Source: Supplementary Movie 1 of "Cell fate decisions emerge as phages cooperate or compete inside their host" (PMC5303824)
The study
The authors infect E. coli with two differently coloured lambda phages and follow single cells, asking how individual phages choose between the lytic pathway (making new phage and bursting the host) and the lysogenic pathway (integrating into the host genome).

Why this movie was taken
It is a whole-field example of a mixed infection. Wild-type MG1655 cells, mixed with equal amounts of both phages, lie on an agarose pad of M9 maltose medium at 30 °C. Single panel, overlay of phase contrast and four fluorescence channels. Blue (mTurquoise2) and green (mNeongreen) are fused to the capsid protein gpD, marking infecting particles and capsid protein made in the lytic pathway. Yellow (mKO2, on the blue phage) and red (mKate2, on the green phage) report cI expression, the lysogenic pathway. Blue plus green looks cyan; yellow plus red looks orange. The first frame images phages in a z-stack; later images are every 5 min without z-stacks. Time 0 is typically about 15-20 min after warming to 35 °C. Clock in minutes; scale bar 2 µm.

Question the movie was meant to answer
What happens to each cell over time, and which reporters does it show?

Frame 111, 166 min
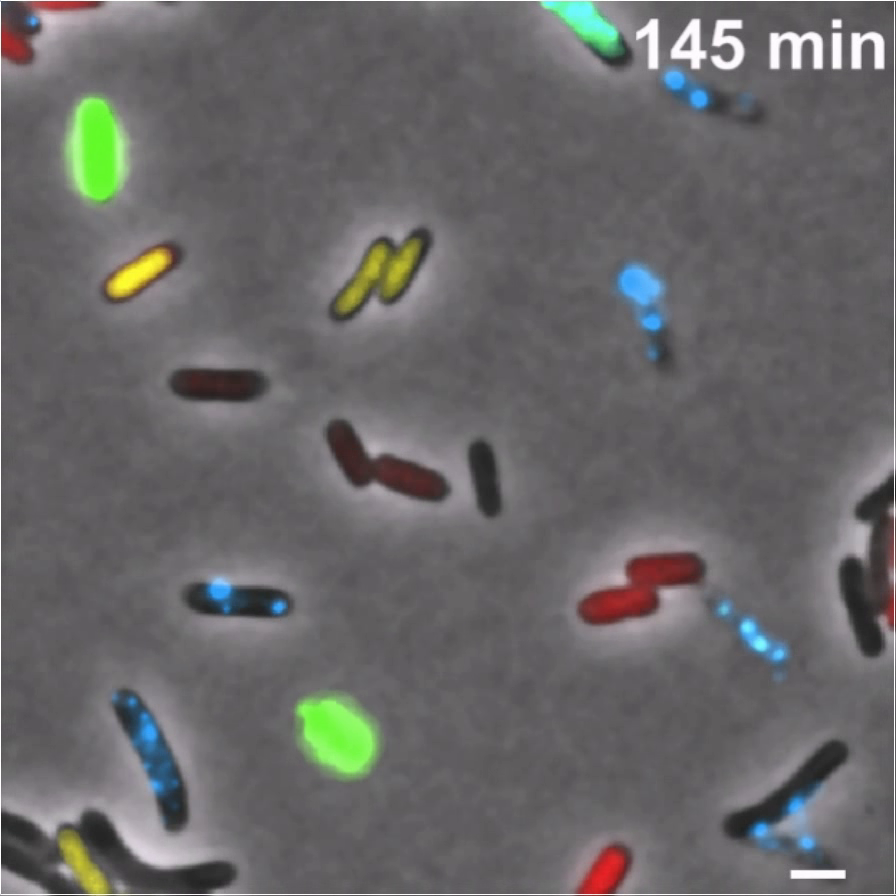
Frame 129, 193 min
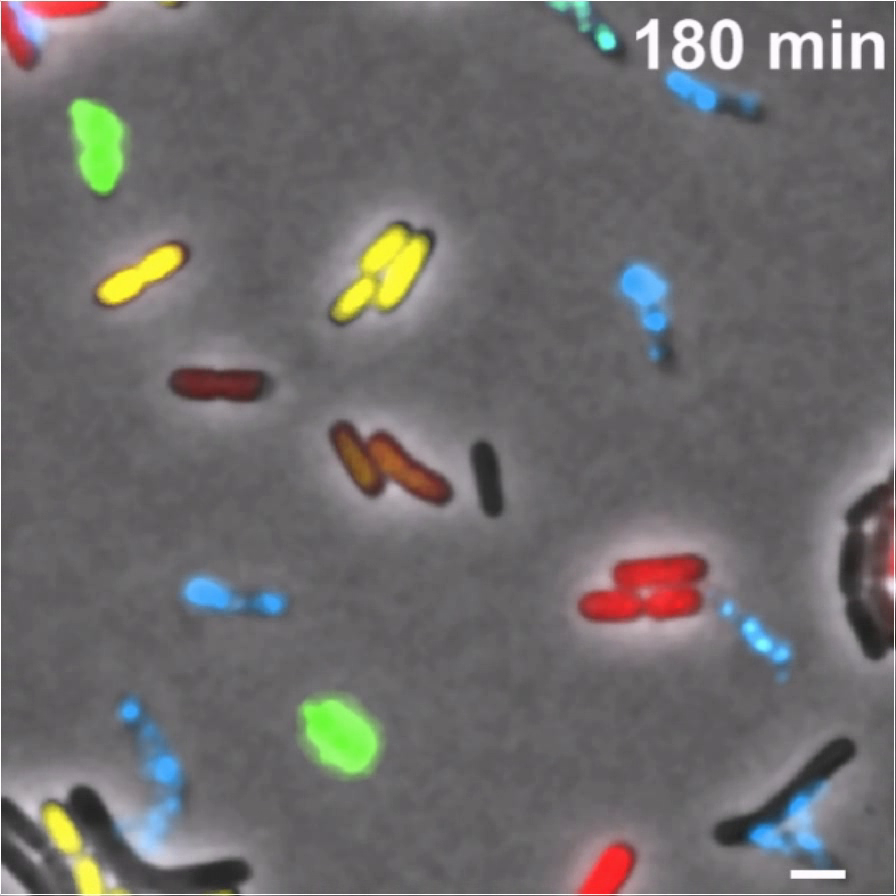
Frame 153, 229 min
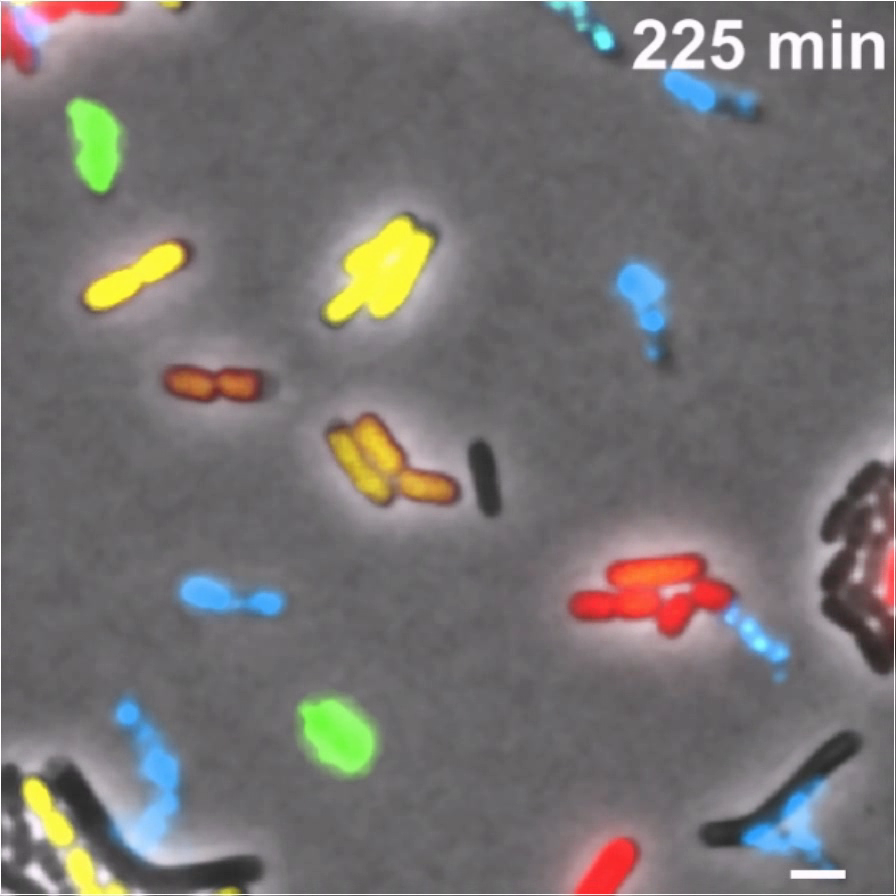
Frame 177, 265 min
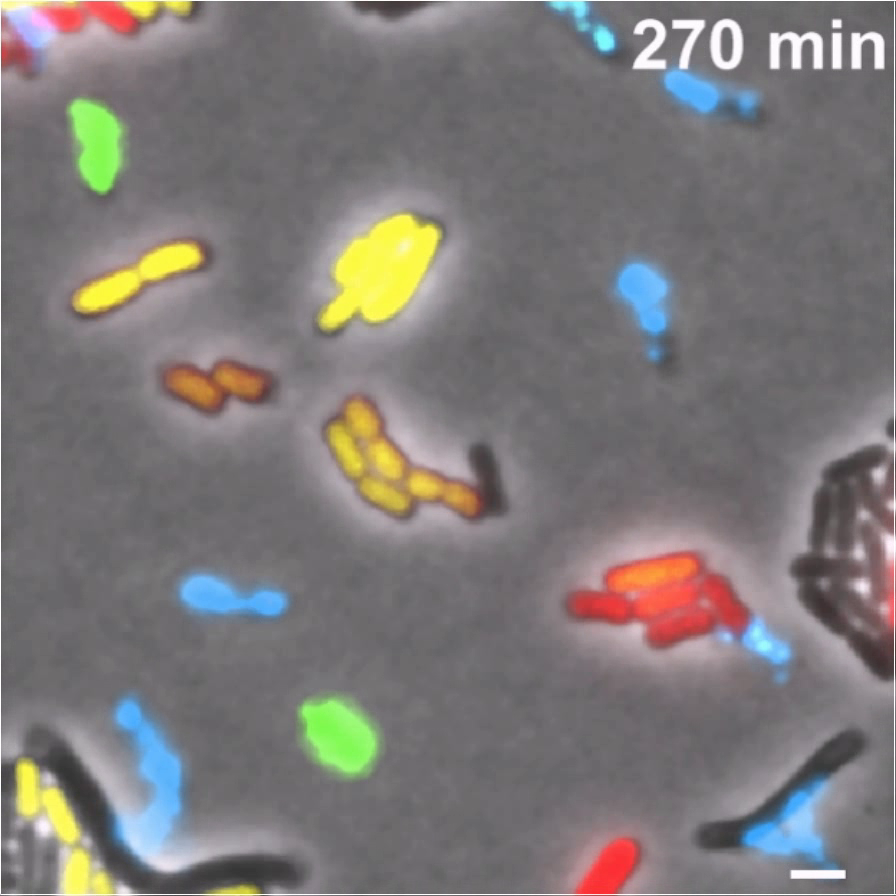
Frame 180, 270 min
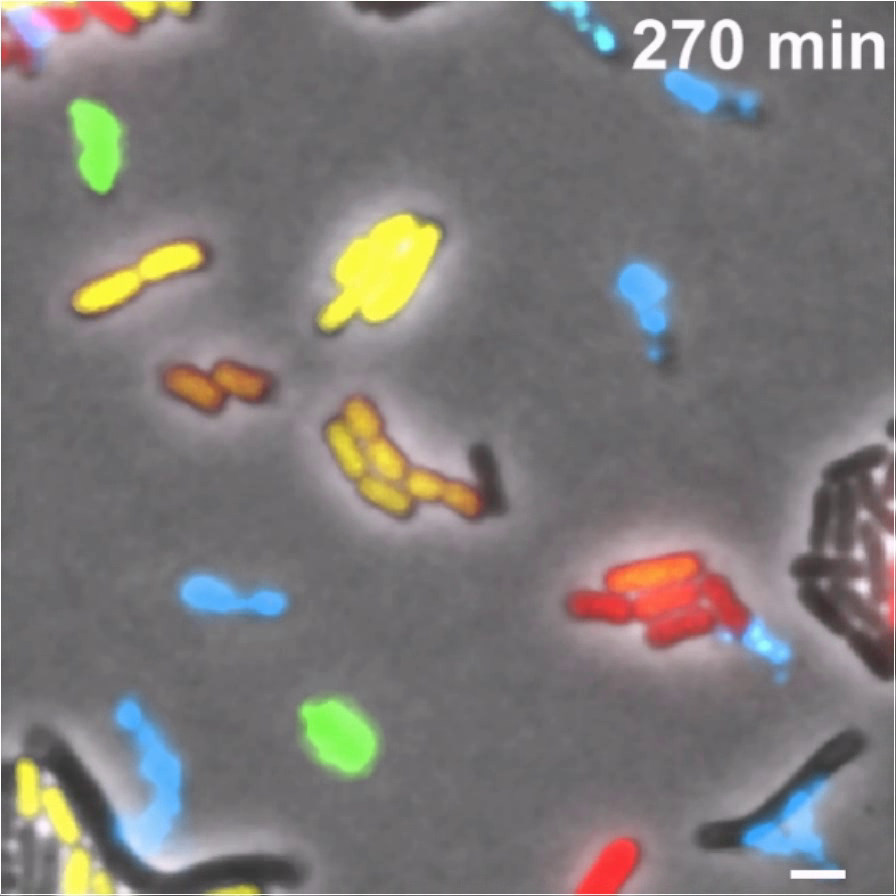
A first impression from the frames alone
MKO2 appears very late and in only part of a lysogen-like family next to a burst cell, possibly from superinfection by progeny phage. The founder shows mKate2 from about 40 min and divides by about 140 min, but clear mKO2 appears only from about 190 min, in one rod, with a weaker second rod later; the other sisters remain mKate2-only. This lag of about 150 min exceeds the roughly 35-100 min lag in the other dual lineages, so slow mKO2 maturation alone fits poorly. The mKO2 rod appears to descend from the daughter nearer the ghost, which burst at 80-85 min and contained mTurquoise2-gpD. From established knowledge, CI in an immune cell blocks lytic genes of an incoming lambda but can activate PRM, so a superinfecting genome could switch on its own cI reporter without killing the cell. This is a guess. Unequal inheritance of an original mKO2 phage genome is the main alternative.

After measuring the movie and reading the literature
Second virus reporter appears late in some sisters
In one family of bacteria carrying a dormant virus, the colour of a second virus appears about 140 minutes after the first and in only two of five final sisters; a blue virus already on the mother cell at the start is the simplest source, but the cause was not tested and re-infection from a burst neighbour cannot be ruled out.

The cause is untested: blocking adsorption, raw yellow traces and prophage sequencing are needed, and none can be done from this overlay movie. What is seen is one family.

Lambda phages that settle as dormant prophages switch on cI. Here each carries its own cI reporter: red (mKate2) for the green-capsid phage, yellow (mKO2) for the blue-capsid phage. The first reader saw a red family in which yellow came very late and only in some sisters, beside a burst cell, and suggested re-infection by progeny.

The observation holds. The founder turns red at about 40-45 min on the movie clock. Yellow is absent from the upper rod until about 180 min and then climbs. A granddaughter in the other branch follows at about 207 min, more weakly. The other three of five final rods stay red only to 270 min. A separate, equally bright red family never gains yellow, so this is not saturation or crosstalk. The 142 min lag is the longest of four dual-colour families (others 40, 54 and 82 min), and this is the only one of four that is sectored.

Frame 1 supplies a simpler source. The founder carries a blue particle and no detectable green one, and blue phage carry the yellow reporter. The red signal is what needs an unseen phage, a dark infection; lineage C offers a parallel. mKO2 also matures slowly, about 72 min against 20, and yellow in both branches fits one early infection better than two later ones. I infer late arrival or early repression of the original blue genome, passed to only some branches, at about 65%.

Several measurements go against this. Lineage C, with the same blue-only start, turns yellow after only 40 min. Lineage E had a blue particle and never turned yellow, so 5 of 6 traced founders with blue particles gave mKO2. Lineage A, 7 µm from blue ghosts, turns yellow at 192-196 min, but its red is late too.

Re-infection remains at about 27%. The neighbour burst at about 83 min beside the founder and yellow began about 102 min later, much like the first-infection delay elsewhere. The two sisters that end touching the ghost stay red, but contact came too late to decide. No particle is seen entering.

The parts of the paper that I opened show mixed lysogens, unequal end-point colours and the maturation issue, not this sectoring; Figs 3-7 were not opened as images. For P22, unequal episome inheritance and an incoming genome switched to repressor production are published. What is new is a single lambda example of a known kind.

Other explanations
1. Superinfection by mKO2-bearing progeny of the burst neighbour: about 27%. FOR: the neighbour made mTurquoise2-gpD and burst at about 83 min with debris beside the founder's pole. mKO2 starts about 102 min after burst, close to the 89-98 min after time 0 (plus about 15-20 min since warming) in C and D. The nearer daughter turned on first, and the only sectored family of 4 is also the one nearest a ghost. AGAINST: mKO2 in both branches needs two events, or one before division (83-140 min) with later duplication. The two sisters that end 0.05-0.3 µm from the ghost stay red only, though contact from about 180 min leaves under 90 min. Dark cells touching a different mTurquoise2 ghost at bottom left for about 90 min show no reporter, also limited by time. At top left, red cells touching a blue ghost stay red, while yellow rods enter from the edge there; their descent cannot be traced, so this counts neither way. No particle entry is visible (40 ms blue/green exposures).
2. Slow mKO2 maturation alone: under 5%. Does not explain 3 of 5 negative sisters.
3. Artefact (saturation, crosstalk, halo): under 3%. The paper reports green->yellow and yellow->red crosstalk only.
4. Display threshold hiding weak mKO2 in all sisters: can shift apparent onset and cannot be excluded without raw data; it would still leave final sister levels differing by tens of grey levels.

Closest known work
Nearest opened: PMC4697819, P22 in Salmonella. An unintegrated episome passes to only one daughter while repressor is inherited by both; an incoming P22 genome silenced by inherited C2 repressor is switched to its own repressor production. Same logic as both readings here. Differs: other phage and host, direct DNA label. What is left as new is only a single lambda family in which a second cI reporter comes on late in 2 of 5 sisters.
PMC5303824 (opened, source): mixed lysogeny, variable DNA arrival, dark infections, slow mKO2; I found no description of sectored late mKO2.
PMC13082703 (opened): fluorescent lambda lysogens and lytic cells imaged in biofilms; superinfection of lysogens by virulent phage, not a late cI reporter.
PMC9168506 (abstract only): lambda lysogens adsorb and block superinfecting lambda, in bulk.
PMC7393140 and PMC5300877 (abstracts only): lambda DNA compartments; integration during lytic development.

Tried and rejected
Saturation or red spill into yellow: rejected with the pure-red lineage. Halo: rejected by the free-side reading and rod shape, though that reading was taken outside a cell and is not an exact match for a neighbouring rod. Held frames: all lags recomputed on the clock. The whole-box run gave a false 109 min mKO2 onset for this family from green in the ghost; replaced by tight and line ROIs. First boxes for A-D were misplaced and unused. Automatic scale-bar detection failed. Ghost contact as a predictor: underpowered, one sectored family. Late absolute onset in A as a refutation of superinfection: dropped, since A's red is also late.

